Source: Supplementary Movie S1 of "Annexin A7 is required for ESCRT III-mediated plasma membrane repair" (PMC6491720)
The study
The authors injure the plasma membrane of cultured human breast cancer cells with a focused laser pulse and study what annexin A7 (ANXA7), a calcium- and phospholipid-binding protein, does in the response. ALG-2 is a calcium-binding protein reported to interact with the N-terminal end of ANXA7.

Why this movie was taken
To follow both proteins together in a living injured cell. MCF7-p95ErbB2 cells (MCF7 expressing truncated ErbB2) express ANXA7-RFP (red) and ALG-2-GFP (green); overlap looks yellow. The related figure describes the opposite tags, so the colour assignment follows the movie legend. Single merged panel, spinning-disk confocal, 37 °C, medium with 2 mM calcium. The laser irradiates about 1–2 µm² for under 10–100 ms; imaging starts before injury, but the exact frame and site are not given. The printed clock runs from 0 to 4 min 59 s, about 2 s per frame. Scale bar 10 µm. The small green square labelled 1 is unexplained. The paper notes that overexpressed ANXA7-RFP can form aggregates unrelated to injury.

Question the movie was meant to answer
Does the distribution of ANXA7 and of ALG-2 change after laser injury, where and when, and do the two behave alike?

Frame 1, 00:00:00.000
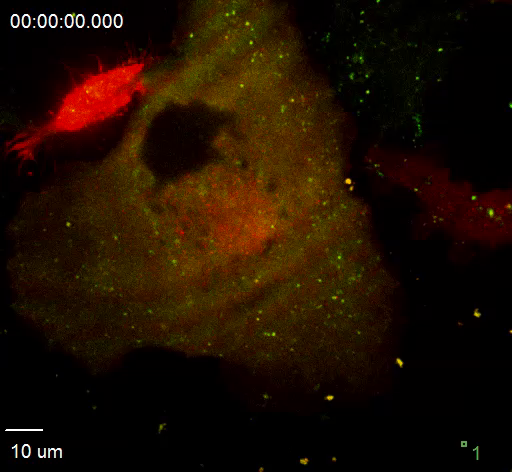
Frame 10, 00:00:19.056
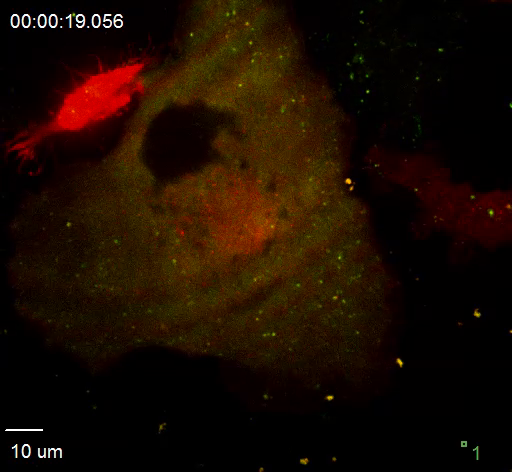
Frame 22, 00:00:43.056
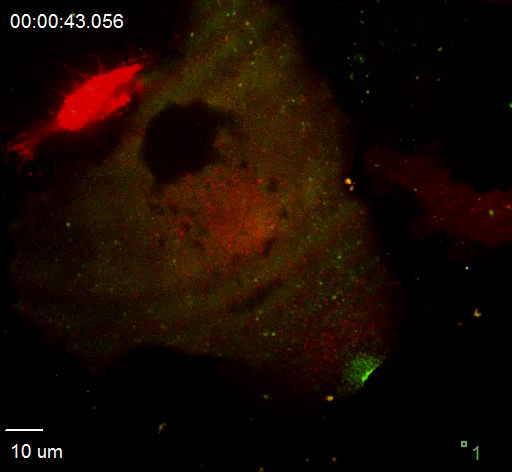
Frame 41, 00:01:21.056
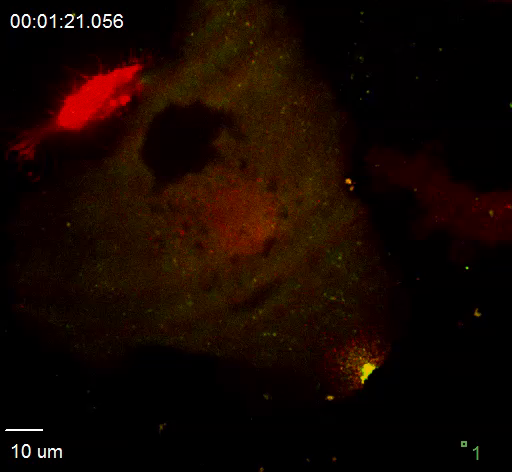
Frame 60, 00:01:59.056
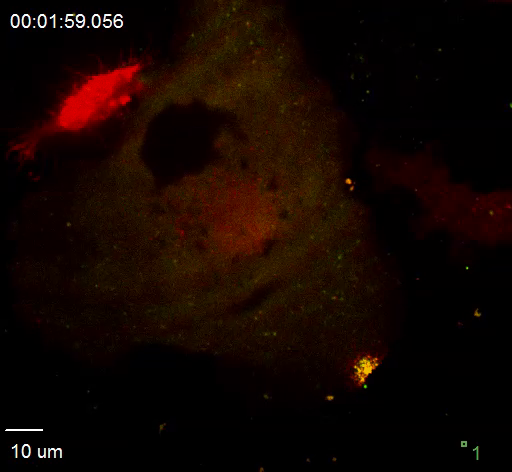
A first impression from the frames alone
ANXA7 condenses reversibly into cell-wide puncta with little ALG-2, and the cytosol between them loses ANXA7. Seen: by 25 s hundreds of discrete ANXA7 puncta fill the cytoplasm and the signal between them shifts toward ALG-2. By 35-43 s most puncta are gone and ANXA7 is diffuse again. No comparable ALG-2 puncta form, and no continuous ANXA7 line outlines the intact cell margin. Known: calcium drives annexins onto acidic membranes, and ANXA7 has a long, low-complexity N-terminal region. Inference: a large part of the soluble ANXA7 pool moves briefly onto vesicles or membrane contact sites, or into calcium-triggered condensates, largely without its reported partner. Such a cell-wide reserve, later refocused on the wound, is not explained by the background.

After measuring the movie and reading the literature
Wound triggers a brief cell-wide protein speckle wave
In the one cell filmed (1 of 1; 0 of 3 other cell movies show the same one-colour phase), a laser wound is followed within seconds by a wave of hundreds of fixed red dots that dissolves in about 15 seconds, but the paper labels this cell with opposite colours in its figure and its movie, so the dots may be ALG-2 rather than annexin A7.

What cannot be tested comes first: there is no calcium reporter, organelle marker, RFP-only control or verified tag, so cause, docking site and protein identity stay open.

What is seen, in one cell (1 of 1), is striking. After a wound at the lower corner the red protein, until then mostly diffuse, breaks into dots on the wounded side only (frame 11), past mid-cell in frame 12 and throughout by frame 13, about 18-20 um/s. Red spots rise from 231 to 765 and fall to 371 by frame 20. The dots stay in place (correlation about 0.94), and the cytosol between them drops to about 0.70 while total red is 0.86, so roughly a fifth of the signal moves and later returns. This is reversible capture at fixed sites. Green is not enriched at the dots; a 10% enrichment would have been detected. Against a wholly unchanged green channel, its spot number and far-field contrast rise slightly at frame 12.

The first reader is right about the pixels, but the protein's name is not safe. Fig. 2a and Supplementary Fig. S2a show this same cell with red labelled ALG-2-RFP and green ANXA7-GFP; the movie legend and Fig. 2b key say the opposite.

I lean to ALG-2. ALG-2-GFP forms widespread dots that vanish while an ANXA7 mutant stays diffuse (Fig. 4d), and ALG-2 is reported to relocate with calcium and bind Sec31A at ER exit sites (reference titles only). Green arriving first at the wound would also suit the paper's model. On this reading the surprise reverses: the partner moves without the annexin.

Evidence against that lean: ANXA7-RFP also forms dots in S3-S5, some without a green rise in S4 and S5; the control ALG-2-GFP cell in Fig. 2d shows no obvious wide dots at 30 s; and ANXA7-mRFP makes ALG-2-independent puncta on damaged lysosomes in MCF7 cells (PMC10860759), the nearest paper I opened.

Injury-linked puncta recur in 3 of 3 other cell movies, but the one-colour, 15-second wave in 0 of 3; gaps around injury could hide it in two. Condensation is less likely because the dots neither move nor visibly merge.

The paper's stills of this cell (0 and 90 s) skip the wave. The wave is real; it is probably a new instance of known calcium-driven relocation. The label conflict matters to anyone using this movie to order the two proteins. A tag-checked repeat with calcium, Sec31A and lysosome markers would resolve it.

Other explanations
1. Red is ANXA7-RFP (movie legend correct) binding endomembranes by its calcium-dependent core, without ALG-2. For: legend, Fig. 2b key, ALG-2-independent ANXA7 puncta in MCF7, red-only sites in S4/S5. Against: Fig. 2a/S2a labels; most S3 and S4 sites are two-coloured; Fig. 1d at 34 s shows no clear cell-wide ANXA7-RFP dots in either panel viewed, though the wave could be over. About 30%.
2. Calcium-triggered ANXA7 condensate. For: ANXA7 and its proline-rich region phase separate in vitro (PMC10634317, abstract only). Against: dots are fixed, do not visibly merge, dissolve in seconds. Not tested directly. About 5%.
3. Laser heating, focus shift, compression or bleed-through. Against: travelling front over several frames, no drift, neighbour 0.90-0.95, spike-in detects 10%. Heating without calcium has no control. Under 3%.
4. Lysosome damage. Against: cell-wide within about 4 s, reversed in about 15 s, whereas reported lysosome puncta were scored over 15 min of drug. No lysosome marker. Under 5%.

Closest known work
Nearest opened: PMC10860759 (opened, passages). ANXA7-mRFP puncta in MCF7 cells independent of ALG-2, but on drug-damaged lysosomes over minutes. Left as new: the seconds-long, one-colour wave after a plasma membrane wound, in one cell, protein identity open.
PMC6491720 (source, opened): same cell; later puncta in Fig. 4a,d; early wave not described.
PMC5037681 (opened, passages): ALG-2 review; reference titles name la Cour 2007 (ALG-2 localisation oscillates with calcium) and Shibata 2007 (calcium-dependent ALG-2 at ER exit sites). Same kind if red is ALG-2; originals not opened.
PMC6150531 (opened, passages): ALG-2 aids recovery from membrane damage; survival data, no such puncta in passages read.
PMC13104859 (opened, passages): ANXA11/sorcin at wounds; no matching wave in passages read.
Search abstracts only: PMC10907313 (ALG-2 binds SEC31A and acidic membranes with calcium), PMC10634317 (ANXA7 phase separation in vitro), PMC8877144 (ANXA4/A6 wave along the sarcolemma).

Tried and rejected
Drift or focus (registration 0.1 px or less; neighbour 0.90-0.95). Colour-subsampling loss of green. Pre-existing green spots as docking sites (not above chance). Spot counts in S3 not used: texture dominated, 151 red spots before injury and no clear rise. S5 not used to order the proteins: channels look offset and frames repeat. My first estimate that a third of the red pool moved ignored the fall in total red and was cut to about a fifth. No numerical registration of Fig. 2a to the movie; the match is visual, on several shared landmarks.

